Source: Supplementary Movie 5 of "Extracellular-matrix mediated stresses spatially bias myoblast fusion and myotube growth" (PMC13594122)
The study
The authors grow primary myoblasts, isolated from the hindlimb muscles of 11-day-old chicken embryos, on soft fibronectin-coated silicone gel (PDMS, 15 kPa). They film the cultures as they differentiate, and ask how cell organisation and mechanics relate to myoblast fusion.

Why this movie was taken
It is a close-up of an untreated culture, used to follow individual cells over time. Cells were transduced with a lentivirus encoding Lifeact-NeonGreen (actin, green) and tdTomato-Myl9 (non-muscle myosin-II light chain, magenta). Expression varies from cell to cell, so some cells are bright, differ in colour, or show no cytoskeletal label. Nuclei are stained live with low-dose Hoechst (blue). Single panel, wide-field, 10x objective, in differentiation medium; the methods give one frame every 10 min, and the printed clock runs from 00:00 to 43:00 h. Scale bar 100 µm according to the caption.

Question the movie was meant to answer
How do the labelled cells and the nuclei change in shape, arrangement and labelling over about two days in culture, and how do neighbouring cells interact?

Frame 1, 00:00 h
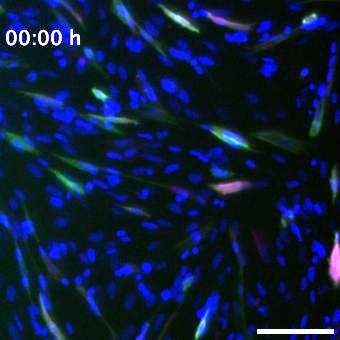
These are primary chick myoblasts, muscle precursors that in differentiation medium normally leave the cell cycle, elongate, align, adhere and fuse into multinucleated myotubes. In other studies, fusion depends on the membrane proteins Myomaker and Myomixer, along with actin remodelling at the contact site. Actomyosin also lets the cells pull on the soft fibronectin-coated gel and on each other, so their arrangement and mechanics may influence which cells meet and fuse. Mosaic expression of Lifeact (F-actin) and Myl9 (myosin-II light chain) makes single cells traceable, and labels shared between neighbours could reveal cytoplasmic mixing. Hoechst shows the nuclei of unlabelled cells too.

At the start, the culture is already crowded and partly organised. Most labelled cells are slender bipolar spindles, many some 50–80 µm long, and their ratio of Lifeact to Myl9 differs widely, as expected from uneven transduction. Neighbours share an orientation locally, but its direction changes across the field, and sparser gaps remain. Most nuclei are oval and separate; others form clumps or short rows along thin processes, especially at the lower left. These may be early myotubes or simply overlapping, aligned cells: without visible cell borders, one frame cannot decide, so the extent of fusion is still unknown.

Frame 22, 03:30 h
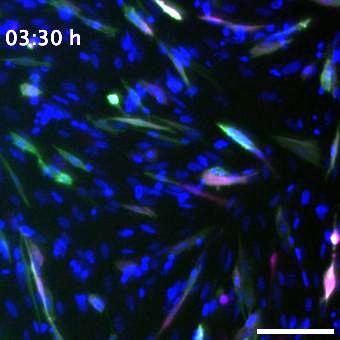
The myoblasts are still mostly migrating and reshaping as individuals, gliding along their long axes while the local alignment is kept. This is the search-and-contact phase that in other studies precedes fusion. Cycles of actin protrusion and myosin-driven retraction probably explain why spindles shorten and re-extend within an hour or two. One Lifeact-bright spindle at the left shortens into a plump body, and by 03:30 a neighbour's thin process reaches it. Another Lifeact-bright cell stays spindle-shaped until 03:00, then rounds within 30 min; mitosis, retraction or detachment could each explain this.

In the centre, a Lifeact-labelled cell now lies against the Myl9-rich cell, but their labels remain distinct, so contact has not visibly led to cytoplasmic mixing. At the right edge, the large Myl9-bright cell narrows and a second bright body appears, joined by a thin strand; division or an arriving neighbour are both possible. Nuclear groups regroup as cells move, so many early clumps were probably crowding rather than myotubes.

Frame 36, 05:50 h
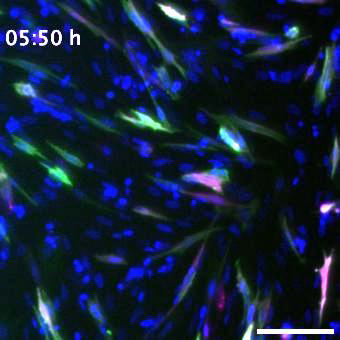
The myoblasts are now turning chance encounters into side-by-side adhesion, but most contacts remain provisional. The Lifeact-bright cell that had rounded re-spreads within 20 min, so it had not permanently detached or died. With no clear second labelled daughter, transient retraction now looks likelier than mitosis. It extends toward the paler spindle below, touches it end-on by about 04:40, then swings parallel and lies along it by 05:30. Adhesion and cortical actin remodelling probably drive this alignment, which widens the contact where fusion could occur. By 05:50 the pair forms one bright, compact profile with separate tips; overlap could produce this, so fusion is possible but unproven.

Other contacts show that touching is not enough. The Myl9-rich cell and its Lifeact-labelled neighbour in the centre still keep distinct labels after more than two hours. The Lifeact-bright pair at the left loses its bridging process, and the two Myl9-bright bodies at the right edge move apart, the lower one stretching into a narrow spindle.

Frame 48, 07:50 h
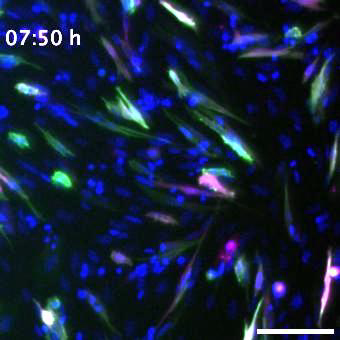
The myoblasts are still testing contacts, and several loosen rather than mature into fusion. The Lifeact-bright pair stays one compact spindle until about 06:50, then opens into a fork, and by 07:50 a bright rod lies across a paler, fanned body. This weakens the earlier hint of fusion: two overlapping cells now seem likelier, although one branching cell remains possible. The central Myl9-rich cell and its Lifeact-rich neighbour also keep distinct labels.

Beside them, spindles slide into a shared diagonal stream, and a formerly blunt Lifeact-rich cell elongates along it. Above, a long linear profile, probably two cells in tandem, parts between 07:30 and 07:50 into compact ends far apart; such quick shortening suggests release of actomyosin tension.

At the right edge, the small Myl9-bright body travels roughly 80 µm in an hour to rejoin the lower spindle, reversing their separation. It is probably weakly attached, or drawn in by a process. At the left, one double-labelled cell almost certainly divides: it draws in its tail, is a sphere at 06:50–07:00, becomes two abutting lobes at 07:10–07:20, and the lobes begin to re-extend by 07:50. So at least one cell is still cycling in differentiation medium, unlike the earlier cell that rounded and re-spread as one.

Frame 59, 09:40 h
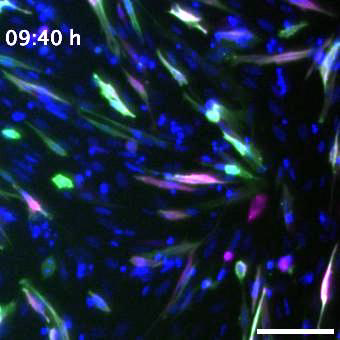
The myoblasts are now sharpening their local order, and spindles from the left, above and below increasingly point toward one spot right of centre. Around it the cells' orientation turns through half a circle, as at a +1/2 defect of a nematic. Mutual alignment and contractile pulling could both produce this pattern; in other myoblast sheets, contractile nematic flows make most such defects move, while stationary ones gather cells at their head (PMC10019763). Near that spot the Myl9-rich cell stretches from a blunt body into a spindle beside a paler Myl9-labelled cell, while its Lifeact-rich neighbour draws away with its label still distinct, so their long contact ended without visible fusion.

Above, spindles join into a continuous line by 09:20. By 09:40 it has broken, leaving a compact bright body, which repeats the earlier parting and again suggests tensile end-to-end links that fail abruptly. The forked Lifeact pair closes into one lobed spindle, but it reopened before, so fusion remains unproven.

Below, a Myl9-labelled cell stretches out of a rounded cluster and travels about 60 µm toward the convergence, then broadens. The round body left behind could be a second cell, a daughter or shed cytoplasm.

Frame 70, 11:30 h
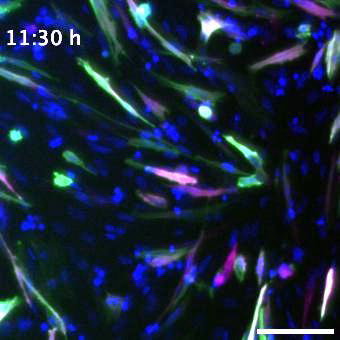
The myoblasts keep polarising along the local streams, but they arrive at and leave the convergence point rather than settling there. The Lifeact-rich lobed profile left of it stretches from about 75 to 130 µm as its lower tip advances, briefly carrying an actin-rich knob, and narrows into one continuous spindle. It no longer forks, so either one branching cell or a merged pair fits; its label cannot tell which.

Two other Lifeact-rich cells now meet tip to tip at the convergence: the smaller rounds at 10:00, then spreads toward it by 10:40. The Myl9-rich cell retracts its leading tip into a blunt end while its paler Myl9 neighbour slides past, again without visible label sharing.

The Myl9 cell that had travelled to the convergence reverses, moving roughly 75 µm back to touch the round body it left. That return suggests lingering adhesion or a tether, or simply chance. Another Lifeact-bright cell becomes round without visibly dividing; mitotic arrest, detachment or contraction are all possible.

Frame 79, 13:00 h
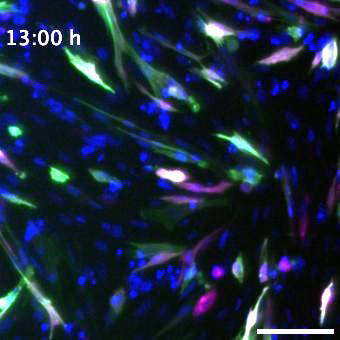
The myoblasts now give the first good candidate for fusion. A Lifeact-labelled process or cell at the rear of the Myl9-rich cell shortens against it, with a sharp label boundary still present at 12:40. By 13:00 that boundary has gone, and one compact body carries both labels throughout. Such quick blending fits a membrane opening that lets cytoplasm mix, perhaps helped by contraction, though one cell folding over the other could look alike, so the mixed label must persist.

A second candidate lies above. A paler Lifeact-labelled cell fans out and reaches the round, bright one by 12:40; by 13:00 the intense body has given way to a larger, dimmer profile with a bright spot. Fusion would dilute the label this way, but re-spreading or lysis is possible.

Elsewhere contacts still fail: the tip-to-tip Lifeact pair at the convergence separates by 13:00, and the Myl9 cell leaves its round partner again. The long Lifeact-rich spindle shortens from about 130 to 85 µm, so its extension was reversible.

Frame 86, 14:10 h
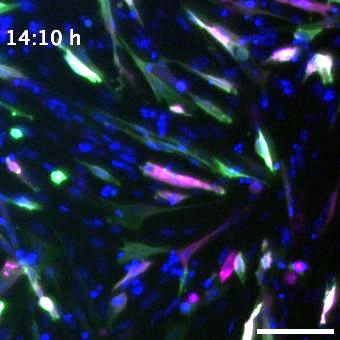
The myoblasts now give the strongest fusion candidate so far. The intensely labelled central cell rounds against its paler Myl9 neighbour at 13:10. Within 10 min its signal begins grading into that neighbour, and by 13:40 one body fills the space of both. Such rapid equalisation suggests a fusion pore opening and widening, letting cytoplasm mix. The merged profile then elongates to about 115 µm by 14:10 with no paler partner re-emerging, so overlap is less likely, though borders and nuclear number remain unresolved. Another Myl9 cell just below stays separate. The earlier 13:00 blending is less certain, since rounding alone could have intensified both labels.

The second candidate weakens: it resolves into a dim fan and a separate Lifeact-labelled spindle, favouring re-spreading or separation over lasting fusion.

At the convergence, one Lifeact-rich cell contracts and swings away while its former partner elongates in line with the stream. Below, a Myl9-rich cell travels about 55 µm to lie beside a Lifeact-labelled cell, with labels still distinct.

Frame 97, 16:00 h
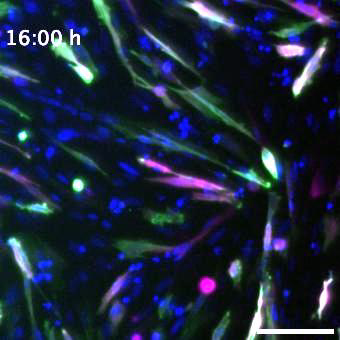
The myoblasts are concentrating contacts at the convergence point, and the strongest fusion candidate now weakens. From about 14:30 the supposedly merged Myl9-rich profile opens at its rear, and by 16:00 a brighter slender process and a paler spindle are distinct. Two overlapping cells are again plausible, though a branched fused cell could look alike, so the 14:10 note overstated the case for fusion. The separate Myl9 cell below slides about 50 µm alongside it toward the convergence.

Below the convergence, a compact doubly labelled cell stretches upward after 15:00, probably by actin-driven protrusion, and forms a long tandem line with the bright spindle beneath. Above, Lifeact-labelled spindles align into a line leading there too.

The Myl9-rich cell beside its Lifeact neighbour rounds within 20 min, separates by 15:00 without label sharing and stays spherical. More than an hour without respreading or visible division favours detachment or death over brief contraction, though mitotic arrest remains possible. A dim Lifeact-labelled cell loses its long tail and becomes compact and grainy: retraction, or perhaps early death.

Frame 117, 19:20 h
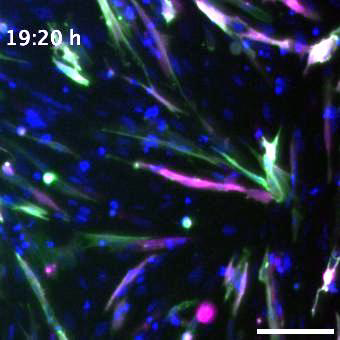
The myoblasts now reorganise the convergence: contacts from the left tighten while those from below fail. The split Myl9-rich profile closes again after 17:10 and stays one smooth spindle from 18:10 to 19:20. This partly revives the fusion candidate, although tight alignment of two cells could look the same. A paler Myl9 cell sits at its leading end with its label still distinct, extending the line to about 175 µm and touching the Lifeact-rich cells.

There, the brightest Lifeact cell rounds around 17:40, then sends out new pointed processes by 18:50 and shares a V-shaped base with its neighbour, so the rounding was reversible. The tandem line below breaks by 17:10, and a faint Myl9 cell lets go, rounds by 18:10 and re-elongates at a new angle; contractile tension probably outpulled weak adhesions.

At upper right, three bright cells link into a chain. The grainy Lifeact cell respreads by 16:30 into thin, faint profiles, but by 18:30 they have gone and a bright body sits at their far end, a ball about 13 µm across by 18:50; it is probably the same cell, collapsed. At the left, a Lifeact-bright cell has likewise been a ball about 17 µm across since 15:50, and the Myl9-bright sphere remains round beyond four hours. Collapse without respreading suggests detachment or early death, so the culture may be losing cells as it organises.

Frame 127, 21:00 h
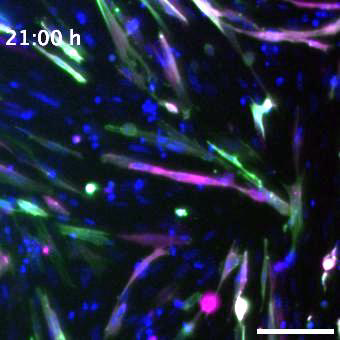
The myoblasts now resolve the convergence by trading partners. The brightest Lifeact cell stretches its pointed processes away from the shared base until 19:50. By 20:10 its attached end has let go and the cell has recoiled into a compact body about 50 µm away, as expected if tension across it exceeded adhesion at the base. By 21:00 it bends and meets a thin process from the upper stream. Its paler former neighbour fans out, then narrows after 20:40 into line with the Myl9 cells, joining them to a vertical strand.

The Myl9-rich spindle still shows no split, prolonging its fusion candidacy, but the paler Myl9 cell at its tip keeps a distinct label.

At upper right, the intense end cell of the chain dims as it is drawn out, leaving a nearly uniform, forked arc. Cytoplasmic mixing could dilute its label this way, but so could thinning and spreading. At lower left, a Lifeact–Myl9 contact separates, with labels unshared.

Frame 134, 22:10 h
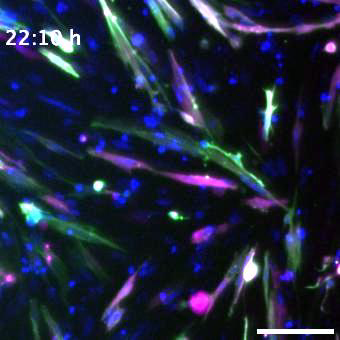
The myoblasts are pulling the convergence apart, and the strongest fusion candidate fails. The bright Myl9 spindle loses its link to the paler Myl9 cell ahead by 21:40, while behind it a paler spindle becomes distinct by 21:50, joined only by a thin neck. Two tightly aligned cells sliding apart now explain this profile best, so its smooth outline in earlier notes was not good evidence for fusion. The Lifeact-labelled cell of the vertical strand also withdraws about 50 µm downward, probably as contractile tension overcame weak adhesions.

Above, the upper stream's thin process detaches from the brightest Lifeact cell, which straightens into a rod. At upper right, the arc's lower branch lets go and a Myl9-bright round cell appears beside it, so the fork was probably a separate cell, weakening the case for mixing there.

Below, the doubly labelled round cell glides about 50 µm along a paler spindle without visibly sharing label. A faint Myl9 cell contracts, brightening probably by compaction, then migrates toward the convergence.

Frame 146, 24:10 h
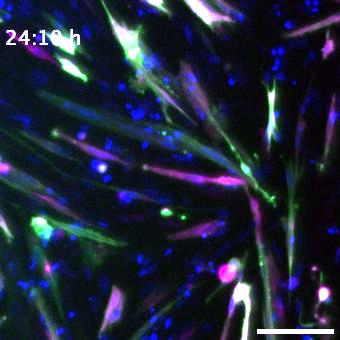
The myoblasts rebuild the convergence by letting go, rounding and re-extending along new axes. The paler Myl9 cell contracts to a sphere by 23:10, re-polarises by 23:50 and is a long spindle by 24:10, turned roughly 90°. It now bridges the bright Myl9 spindle and a Lifeact-labelled process that had grown up from below. Actomyosin contraction probably freed it, and contact with the rising process may have guided it; the labels stay distinct.

Below, the bright doubly labelled cell pulls back a knobbed process and meets an equally bright arm from below, forming a hairpin by 24:10. Both are saturated, so mixing cannot be judged. The Myl9 sphere moves about 45 µm as its paler partner shortens beside it, suggesting it is being carried.

At upper right the arc has broken, further weakening mixing there. At upper left, a broad, intense Lifeact body replaces thin strands within 20 min, probably by contractile recoil.

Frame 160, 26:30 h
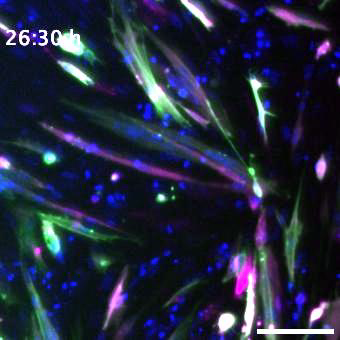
The myoblasts now give a new fusion candidate in the Myl9 line left of the convergence. The bright Myl9 spindle rejoins the paler Myl9 cell behind it by 24:30, then compacts. Between 25:20 and 25:40 its intense label gives way to two evenly dim profiles. One is a smooth spindle roughly 270 µm long with several nuclei along it by 26:30; the other lies along the broad, faint Lifeact band. Cytoplasmic mixing would dilute label this way, but thinning and end-to-end alignment could too, and earlier candidates reopened.

Above, the intense Lifeact body ruffles at 24:30, then spreads by 25:00 into a long cell with parallel actin bundles, so its dimming may simply be spreading.

The Myl9 sphere, round since about 14:30, elongates by 26:10 against the doubly labelled cell. The earlier death reading was therefore wrong for this cell: a myoblast can stay rounded for over eleven hours and still polarise again. At the convergence, a taut Lifeact process recoils after 26:10 into a compact body, again suggesting tension overcame adhesion.

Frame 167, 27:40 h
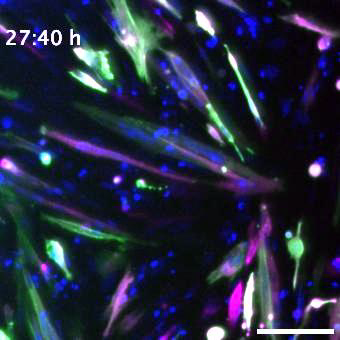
The myoblasts are remodelling the convergence by tension again, now by reeling themselves along processes as well as recoiling. The compact Lifeact cell there stays anchored to the upper stream; its body and nucleus climb that process by roughly 80 µm, mainly after 26:50. By 27:40 it lies in tandem behind a paler Myl9 spindle, with a sharp label boundary and no visible mixing. Left-hand spindles push a broad tip past the site, while the strand below stays separated.

Above, the large Lifeact cell retracts its lower end after 27:00 and spreads a ruffled fan elsewhere; the Myl9 cell tethered to it rounds by 27:20, as expected if tension was released.

The long Myl9 fusion candidate remains smooth but shortens to about 210 µm, and some nuclei assigned to it now appear beside it, weakening that evidence. Below, the intense Myl9 cell separates into two bodies; division, or two cells sliding apart, could explain this. To its right, a Lifeact spindle rounds with two thin processes, from contraction or possibly entry into mitosis.

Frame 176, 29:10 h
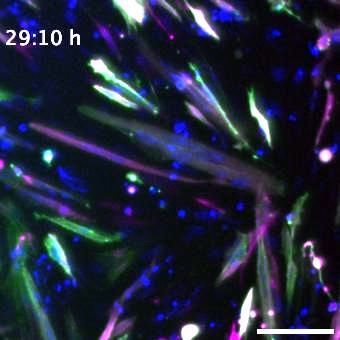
The myoblasts now probably divide again. To the right of the convergence, the Lifeact cell draws in its two processes and is a bright sphere by 27:50, splits into two lobes at 28:20–28:30, and by 29:10 forms two pointed bodies in tandem joined at a narrow waist. Rounding for under an hour and then doubling fits mitosis and cytokinesis, as in the cell that doubled at 07:10; one cell with a pinched middle remains possible until the bodies part.

At the convergence, the strand below regains contact with the left-hand tip by 28:10. The broad Lifeact band behind it, about 280 µm long with many nuclei, loses its distinct Myl9 streak by 28:00 and becomes evenly faint. A multinucleated myotube that took up Myl9-labelled cytoplasm would look like this; so would a cell sliding out of stacked neighbours.

The tandem Lifeact cell climbs alongside the Myl9 spindle, turning end-to-end contact into side-by-side contact without label sharing. Above, one Lifeact cell remodels its ruffled fan into a process, while the larger one recoils roughly 50 µm after 29:00, as if tension were released.

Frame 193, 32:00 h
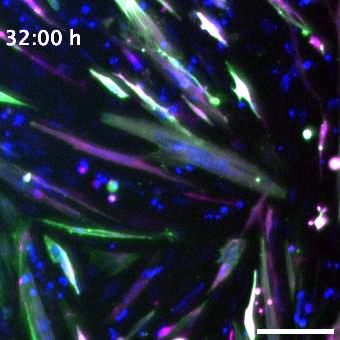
The myoblasts now give the most convincing fusion candidate yet, a labelled cell joining the broad, multinucleated band. One upper Lifeact-bright cell extends an actin-rich knobbed tip until it reaches the band's edge around 30:40, and stays sharply distinct there through 31:50, more than an hour of contact. Only 10 min later, at 32:00, the cell is thinner and dimmer, its tip grades into the band, and Lifeact has begun to rise along the band itself. A fusion pore releasing cytoplasm into a myotube would do this, and actin protrusions promote fusion in other systems. The cell's rear remains distinct, however, so overlap is possible until the gain proves lasting. The neighbouring Myl9 spindle keeps its own label.

To the right, the two tandem Lifeact bodies part by 29:40, strengthening the division reading; the upper one travels up to about 100 µm, fans out, then rounds by 31:30.

Above, the large recoiled Lifeact cell re-extends with parallel actin bundles, while the cell beside the Myl9 spindle withdraws its tip from the convergence, ending in a compact knob.

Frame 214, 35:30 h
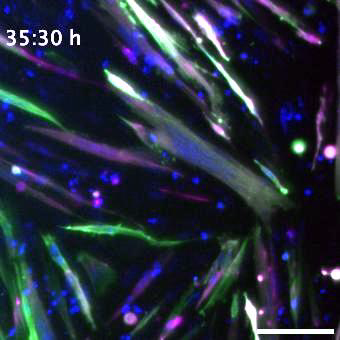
The myoblasts now make fusion the best explanation for the Lifeact-bright cell that met the multinucleated band. By 32:10 the cell has lost most of its Lifeact, keeping a Myl9-tinged rear, while Lifeact nearly doubles at the band's far rear end, which the cell did not cover. By 32:40 its remnant is a second arm running smoothly into the band, and no bright cell re-emerges over the next three hours, unlike in earlier candidates. An open fusion pore probably let Lifeact spread within minutes, with myosin bound to actin bundles following more slowly, although membranes are not visible.

The band then remodels: the new arm widens into its main axis while the older arm shortens to a thin, Myl9-tinged point, through either myotube retraction or an overlapping cell withdrawing. Ahead, its tip bends into the strand below, where the upper Myl9 processes lose their distinct label, a weaker fusion candidate.

Contact alone still does not suffice. An intensely labelled cell docks on the new arm by about 33:10 but keeps a sharp boundary through 35:30. A knobbed Lifeact cell migrates roughly 150 µm to the band's tip, pulls in its tail after 35:00 and also stays distinct.

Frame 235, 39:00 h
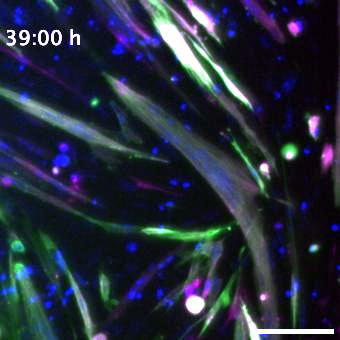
The myoblasts now shift from provisional contact to lasting incorporation, and label mixing gives the clearest evidence of fusion so far. The intensely labelled cell docked on the band pushes an actin-bright tip along it at 35:50–36:00; by 36:10 its own profile has vanished and the band's upper end carries smooth Lifeact label. An opened fusion pore probably diluted it within 10–20 min, after about three hours of docking.

To the left, a Lifeact-rich and a Myl9-rich spindle meet end to side, and a bright actin spot marks their contact at 36:10 as both labels begin to spread. The Myl9 spindle's free rear process is drawn in by 36:50, and one evenly double-labelled spindle remains through 39:00. Reciprocal mixing is hard to explain by overlap alone. In fly muscle an F-actin focus likewise forms at the fusion site, as the core of an invasive protrusion (PMC4546610).

The band's Myl9-tinged "older arm" compacts by 36:00, presses into its edge and leaves Myl9 streaks, so it was probably a separate cell, now absorbed. The band also becomes continuous with the strand below, forming a curved myotube over 400 µm long as its side tip narrows, suggesting myotube–myotube fusion.

The knobbed Lifeact cell still stays distinct, as does a Lifeact spindle arriving from below left.

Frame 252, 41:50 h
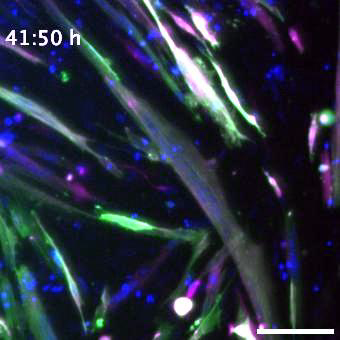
The myotube now consolidates: it straightens, its outer shoulder shrinks to a stub by 40:50, and nuclei remain strung along its middle. Longitudinal actomyosin tension probably pulls the curve taut, and its lasting even label supports the earlier fusions. At its upper end, a Lifeact-rich spindle arrives by 40:50 and docks in tandem, still distinct. To the left, the evenly double-labelled spindle keeps its mixed label, strengthening that fusion case.

At upper right, the intense body's sharp boundary with the paler spindle ahead starts to blur by 39:30, and label runs along that spindle through 41:50. Cytoplasmic mixing would do this, but so would one cell spreading over the other. Its far end, trailing threads like retraction fibres, withdraws about 60 µm.

A small Lifeact spindle leaves the myotube's outer edge without fusing, travels roughly 100 µm up and is gone by 41:50, when a faint neighbouring spindle carries Lifeact: another, still unproven, candidate. The Lifeact cell from the left also backs away unfused.

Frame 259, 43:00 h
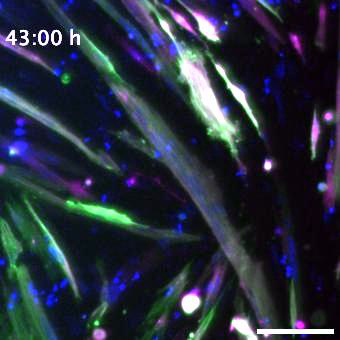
The myotube ends the movie stable while the unfused cells around it keep remodelling. It stays evenly labelled, its last side stub is absorbed, and nuclei still lie along its axis, as expected of a shared cytoplasm held taut by actomyosin. The double-labelled spindle to the left also keeps its mixed label, now more than five hours on, which further supports its fusion.

The Lifeact spindle docked at the myotube's upper end remains distinct, so contact has again not sufficed within two hours. The Lifeact-rich cell from the left withdraws another 40 µm or so, and its hooked tip releases a process from below after 42:20.

At upper right, the intense body draws in its thick rear process after 42:20, leaving a thin thread and a bright bead. Lifeact-rich ruffles or blebs surround its Myl9-rich core, suggesting cortical contraction with active protrusion. This compaction makes its earlier spread of label less convincing as fusion. Nearby, a small double-labelled spindle rounds by 42:40; contraction, detachment or mitosis could explain it.

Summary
Myoblasts polarise, migrate, adhere and pull on one another through actomyosin; fusion then lets neighbours share cytoplasm. In other studies, Myomaker and Myomixer make their membranes fusion-competent.

From 00:00 to about 12:00 the cells were mostly single spindles sharpening their local alignment, and at least one still divided, at 07:10; a second probable division followed at 28:20. Streams from the left, above and below came to point at one spot right of centre, around which cell orientation turns by half a circle, as at a +1/2 defect. Until about 30:00 contacts there repeatedly formed and failed: cells stretched, let go, rounded and re-extended, as expected if tension exceeded adhesion. Early fusion candidates, including the Myl9 spindle of 14:10, reopened by 22:10.

A broad, faint band with many nuclei was present by 29:10. A Lifeact-bright cell met it around 30:40 and gave up most of its label between 31:50 and 32:10; a second, docked since about 33:10, did so between 36:00 and 36:10. The band became continuous with the strand below by 39:00, then straightened, and ended at 43:00 as a stable, evenly labelled, probable myotube about 400 µm long within the field.

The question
The movie answers this partly. Shape and arrangement are clear: separate spindles at 00:00 become converging streams by 11:30 and 21:00, a broad band at 29:10, and one long, straight myotube with nuclei along it at 43:00. Neighbours mostly touch, align and part with labels unshared. Lasting label mixing is rarer and late, best supported at 31:50–32:10, 36:00–36:10, and in the left spindle that becomes doubly labelled between 36:00 and 37:00 and stays so. Actin-bright tips or spots lie at these contacts just before or as mixing begins. Fusion is therefore strongly suggested but unproven, because membranes are invisible and cells overlap in wide-field. Neither fusion rate nor the fate of individual nuclei can be read, and with no perturbation the mechanical role remains inference.

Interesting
First, one cell docked on the band for about three hours, then lost its label within 10–20 min, with an actin-bright tip against the band just before. Membrane competence or the build-up of an actin focus, rather than contact, may limit fusion. Moderately sure; a membrane marker, a split-fluorophore mixing assay, Myomaker reporters or knockdown, and Arp2/3 inhibition would test it.

Second, the myotube formed across the +1/2-like point where differently oriented streams met and repeatedly broke apart. Such a site could gather cells, as stationary defects do in other myoblast sheets (PMC10019763), and concentrate stress, favouring fusion. One example makes this speculative; traction-force maps, many fields, blebbistatin and micropatterned defects would test it.

Third, isolated Hoechst-stained nuclei become about half as many and rounder between 00:00 and 43:00, and small bodies are commoner. Some labelled cells also collapse into balls for hours: a Lifeact-bright one, round from 15:50, shrinks from about 17 to 8 µm by 24:30, and another, round from 18:50, sheds beads after about 22:00. Death could explain this, although the Myl9 sphere recovered after eleven hours. In other studies phosphatidylserine on dying myoblasts promotes fusion through BAI1 (PMC6316137), but prolonged exposure to apoptotic cells gives misshapen syncytia (PMC12897927). Low confidence, since clumping, incorporation into myotubes, dye fading, focus and migration also fit; annexin V, caspase reporters, nuclear tracking and unstained, low-light controls would help.

